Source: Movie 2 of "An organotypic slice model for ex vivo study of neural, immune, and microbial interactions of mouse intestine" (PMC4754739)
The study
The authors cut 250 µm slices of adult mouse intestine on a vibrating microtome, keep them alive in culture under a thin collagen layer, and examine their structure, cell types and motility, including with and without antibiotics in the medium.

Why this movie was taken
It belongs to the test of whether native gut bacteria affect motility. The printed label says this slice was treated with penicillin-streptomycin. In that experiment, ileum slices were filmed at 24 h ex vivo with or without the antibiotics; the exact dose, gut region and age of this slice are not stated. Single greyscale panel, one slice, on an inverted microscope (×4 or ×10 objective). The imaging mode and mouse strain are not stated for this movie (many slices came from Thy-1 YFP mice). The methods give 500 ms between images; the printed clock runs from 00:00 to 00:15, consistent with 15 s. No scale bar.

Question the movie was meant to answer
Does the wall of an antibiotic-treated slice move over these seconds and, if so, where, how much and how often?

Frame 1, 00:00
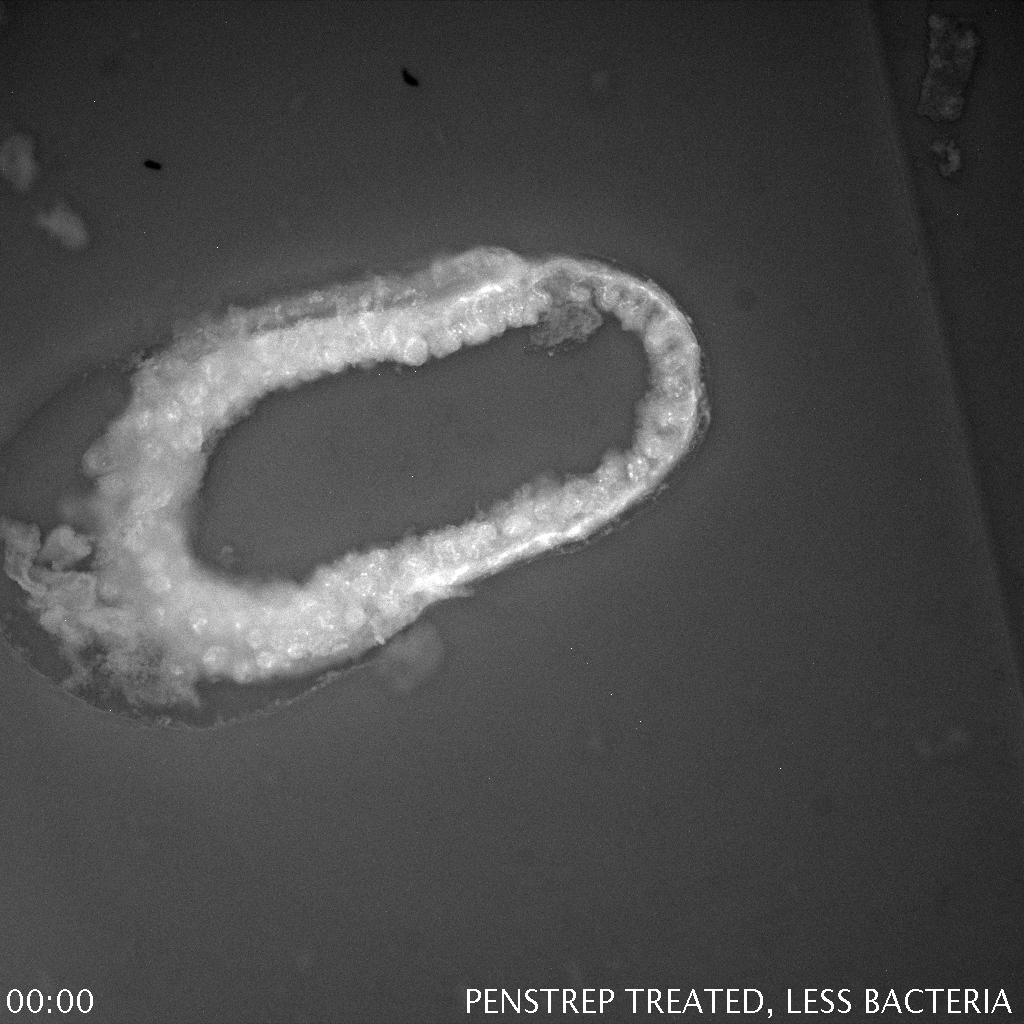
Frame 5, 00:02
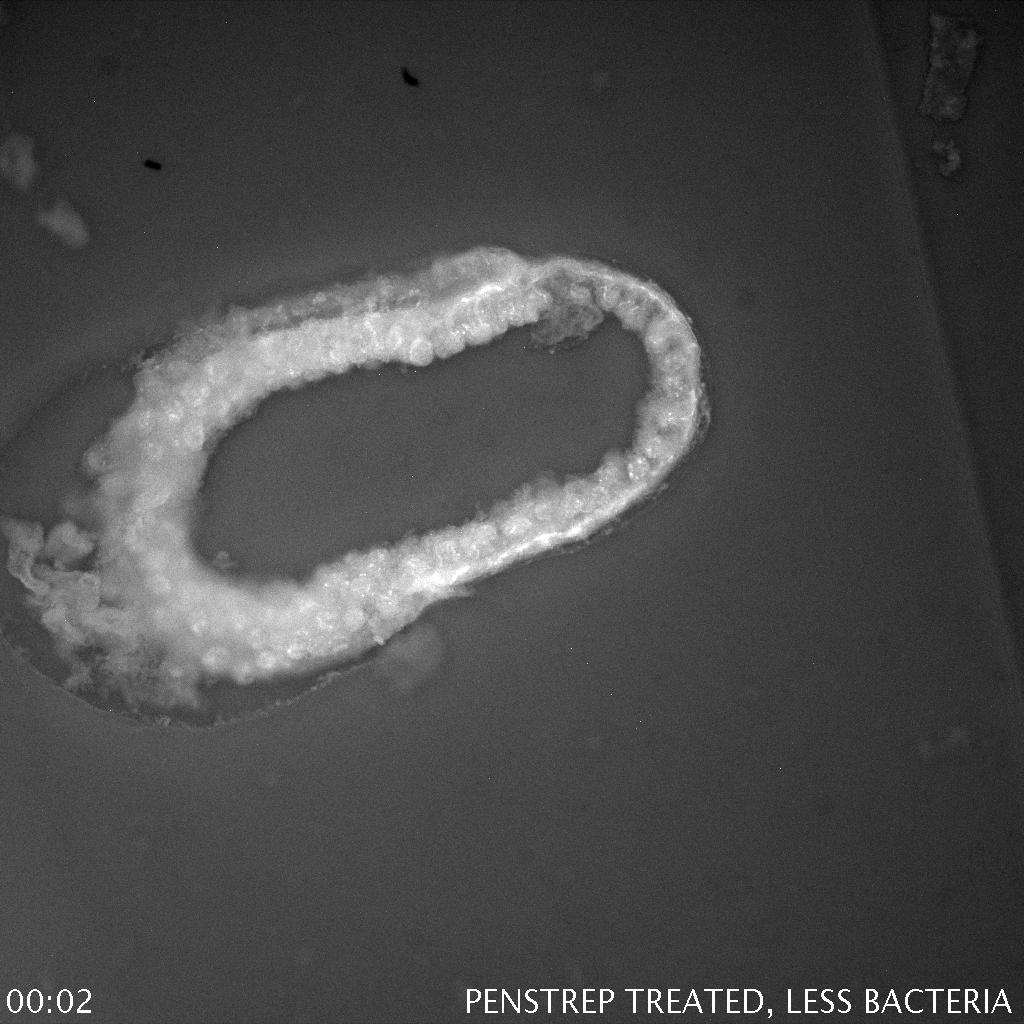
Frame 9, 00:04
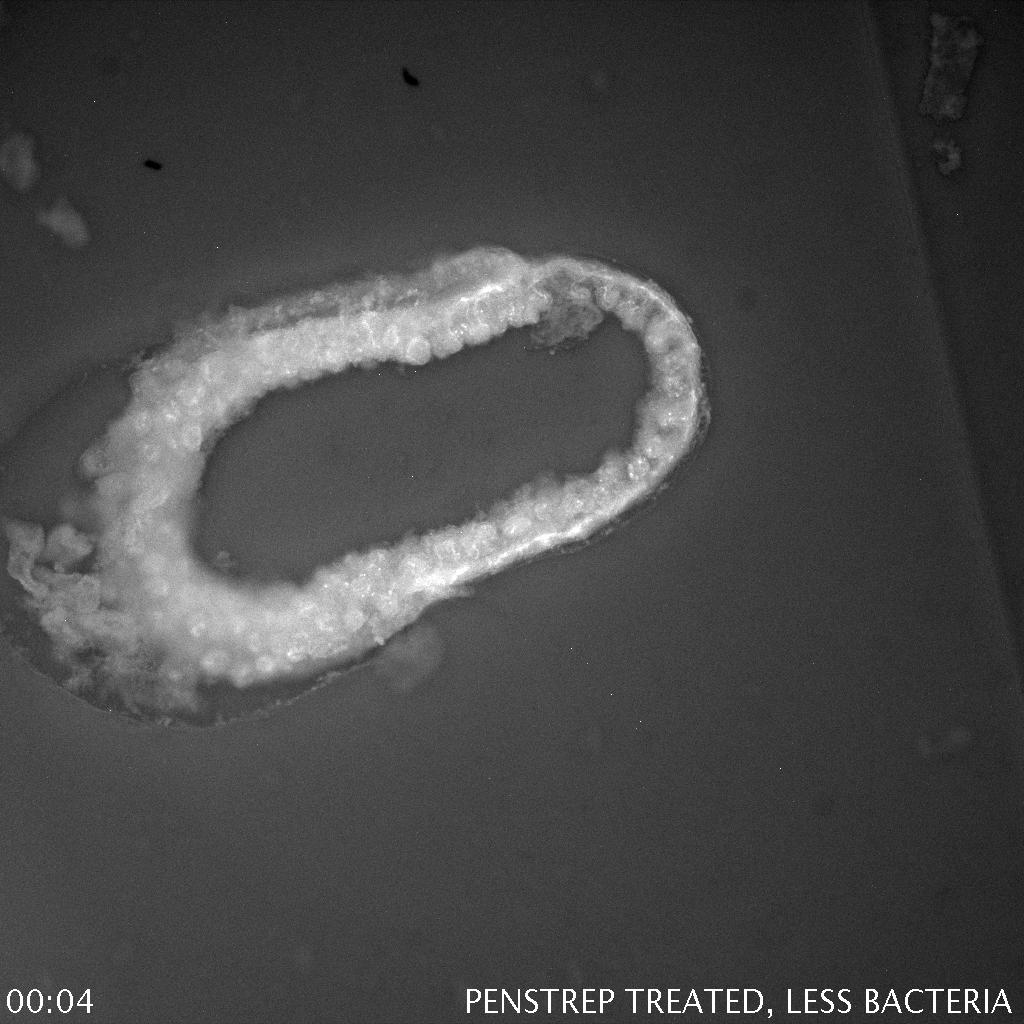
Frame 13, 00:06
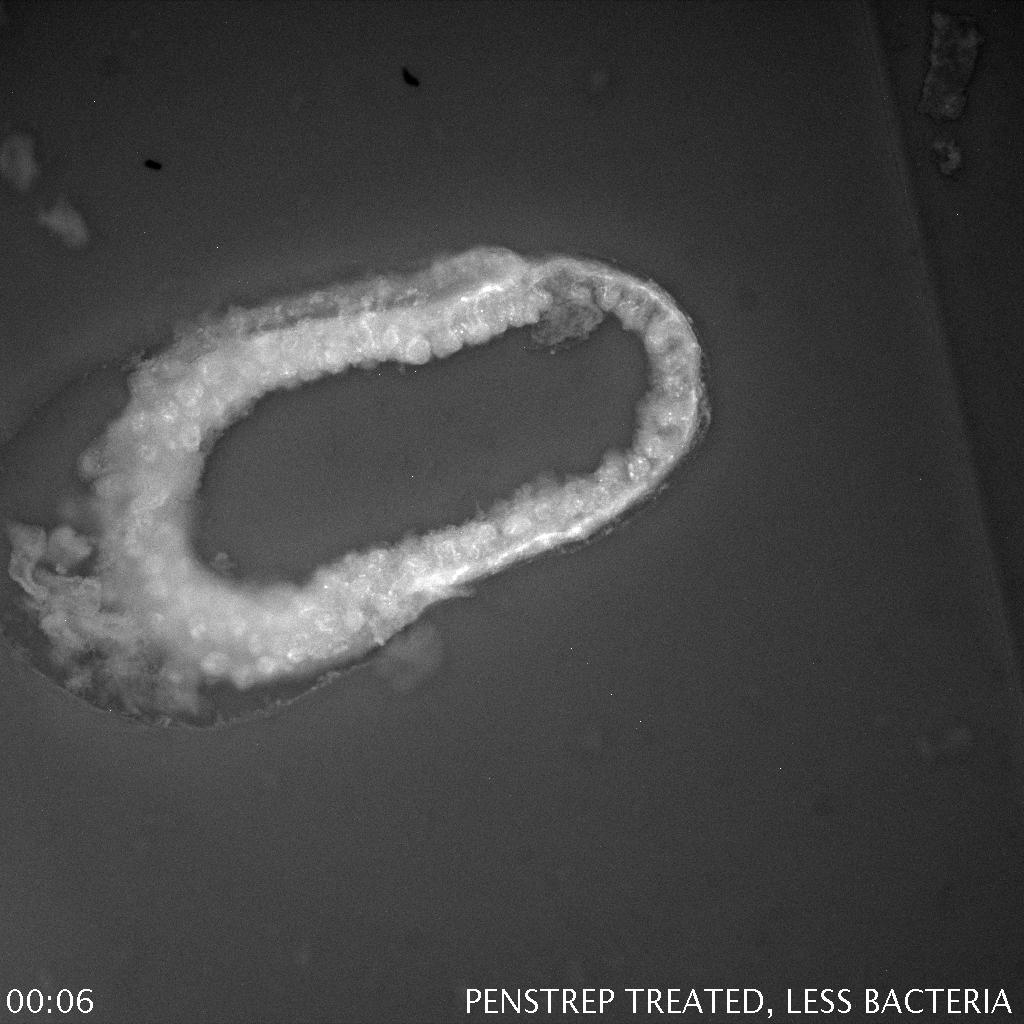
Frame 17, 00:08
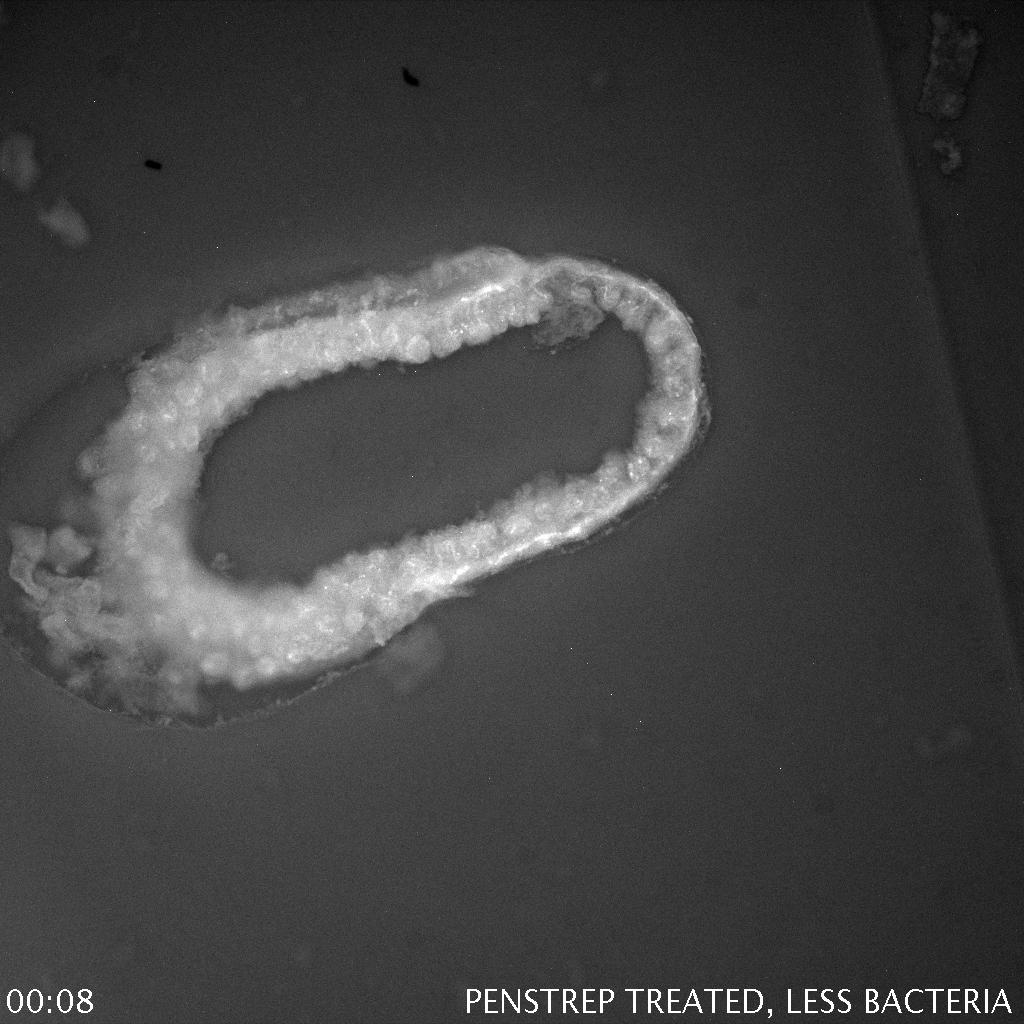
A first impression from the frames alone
The only large pull is already under way in the first half second of recording. Seen: the bump and neighbouring mucosa slide toward the narrow end between frames 1 and 3, then ease back by about frame 7. Nothing of this size recurs in the remaining 12 s. Frame 1 is therefore the only pre-pull baseline. Inference: the start of acquisition (light switching on, shutter or stage disturbance) may have evoked the contraction by stretch or light, or a spontaneous burst happened to be caught. Known: gut muscle and enteric neurons respond to stretch, and murine intestinal activity can come in clusters. If the pull was evoked, the spontaneous motility of this treated slice is only the faint twitching, and comparing the two slices by peak displacement would mislead.

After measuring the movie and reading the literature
One strong gut-slice twitch at recording start
An antibiotic-treated slice of mouse gut makes one clear local twitch in the first seconds of its 15-second clip and only faint movements afterwards, but whether starting the recording caused it is untested, and the untreated slice also begins with a twitch and then simply keeps twitching.

What would decide the cause is missing: no frames before the clip, no light or knock control, and no way to see whether the authors trimmed it. The cause is therefore untested.

Seen: a short stretch of circular wall between the mucosal bump and the narrow end shortens by about 6%, dragging the bump and neighbouring wall 8-10 px towards the narrow end by frame 3 and stretching the wall to the left. The far end stays within about 0.1 px, the lumen narrows by 2%, and most of the movement is undone by frames 6-7. This is the form of a local muscle contraction, not of a stage jolt or focus change.

Seen: no second fast pull of that size. Of 34 wall tiles that moved more than 3 px within a second early on, none did so again; the largest later movement is 2.7 px. The same measure finds repeats readily in Movie 1, where 29 of 40 tiles later matched or exceeded their first movement. Two details narrow the finding. The broad left end creeps outward by a median 6-9 px over the clip, as far as the pull itself, and the upper wall later settles within about 1 px of frame 1, so frame 1 is not the only baseline.

Was the pull evoked by the start of recording? The best point in favour is that both clips, 2 of 2, open with a pull. Against it, in Movie 1 all 3 later left-wall pulls are larger than the first, so such pulls need no recording start. The background shows no rapid early fading that would mark a first exposure, though that does not prove the light was already on. Blue light is reported to relax, not contract, mouse colon. A slight knock could excite ileal mechanosensitive neurons, but the images show none. Clips trimmed to open on a contraction would look the same.

The simplest account, inferred, is a spontaneous contraction in a rarely contracting slice. The paper reports 18 (SD 13) contractions per minute at the lowest antibiotic dose and 34 (SD 7) without. One or two events in 15 s is 4-8 per minute: below the mean, within the spread. In whole mouse intestine quiet gaps average 19 s, so 12 quiet seconds is ordinary. The paper compares rates, not peak displacement, so the suggested bias in peak displacement does not touch its result. 

These statements concern one treated and one untreated slice. A minute of recording around randomised light onsets and separate taps would settle the question.

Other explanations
(1) Evoked by start of light, shutter or a knock: about 12%. For: timing in 2 of 2 clips; mouse ileal myenteric neurons fire within 2 s of deformation. Against: no image jump, focus or brightness step; half of peak already at 0.5 s, fast for a light-evoked neuromuscular response (inference); blue light is reported to relax mouse colon. Untested. (2) Clip trimmed by the authors to open on a contraction: both clips are exactly 31 frames; not separable from the best explanation and counted within it. (3) Last contraction of a cluster that then stopped: about 10%; also spontaneous; needs a longer record. (4) Stage, focus or registration artefact: <3%; excluded by the static far end and graded local motion. Slow outward creep of the left end: loss of tone, spreading of loosely held tissue, or light-induced relaxation; untested.

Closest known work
Nearest: PMC4754739 (opened): same slices, spontaneous contractions, fewer with PS. What is left as new is only the description of one clip: one local pull at the start, quiet afterwards, and slow outward creep. PMC7817771 (opened passages): whole mouse intestine, clusters at 36.7 cpm separated by gaps averaging 18.9 s (range 4.8-55.6), so 12 quiet seconds is unremarkable; differs in being intact, distended and neurogenic. PMC8716924 (opened passages): blue light relaxes precontracted mouse colon (10.5% at 435 nm) and, with 9-cis retinal, reduces motor complexes; opposite to a light-evoked pull, though in the direction of the slow creep; colon, sensitised, minutes. PMC3388088 (opened passages): mouse ileal myenteric neurons fire on dynamic deformation; makes a knock plausible, does not show one. PMC5655012 (opened passages): antibiotics including penicillin V directly alter neurally driven clusters in mouse gut; bears on the PS comparison, different dose and preparation.

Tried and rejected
Phase correlation in windows under-read the pull because static and moving parts share windows; replaced by template tracking. Optical flow returned no output and was not used. Dust tracking failed, so the static right end was the reference. Top-right debris drifts -3 px by template but about -0.1 px in most frames by phase correlation; not used. Median-filter detrending could hide slow events, so late motion was re-tested tile by tile without detrending; result unchanged. Frozen or repeated frames: mean frame differences 3.95-4.47, none. Saturation 0.013%. Static-end sharpness rises smoothly, no step at frames 1-4. Results against my reading: Movie 1 also starts with a pull; one of its two background areas fades slightly faster in the first two intervals (frame 1 excess 0.06%, residual SD 0.06%; the other -0.01%), about one SD, so not evidence either way; the contraction rate here, 4-8 per min, is below the paper's PS means. Not runnable: pre-record baseline, light or tap toggling, drugs, untrimmed files. Searches for light-evoked gut contraction without opsins gave no matching title.

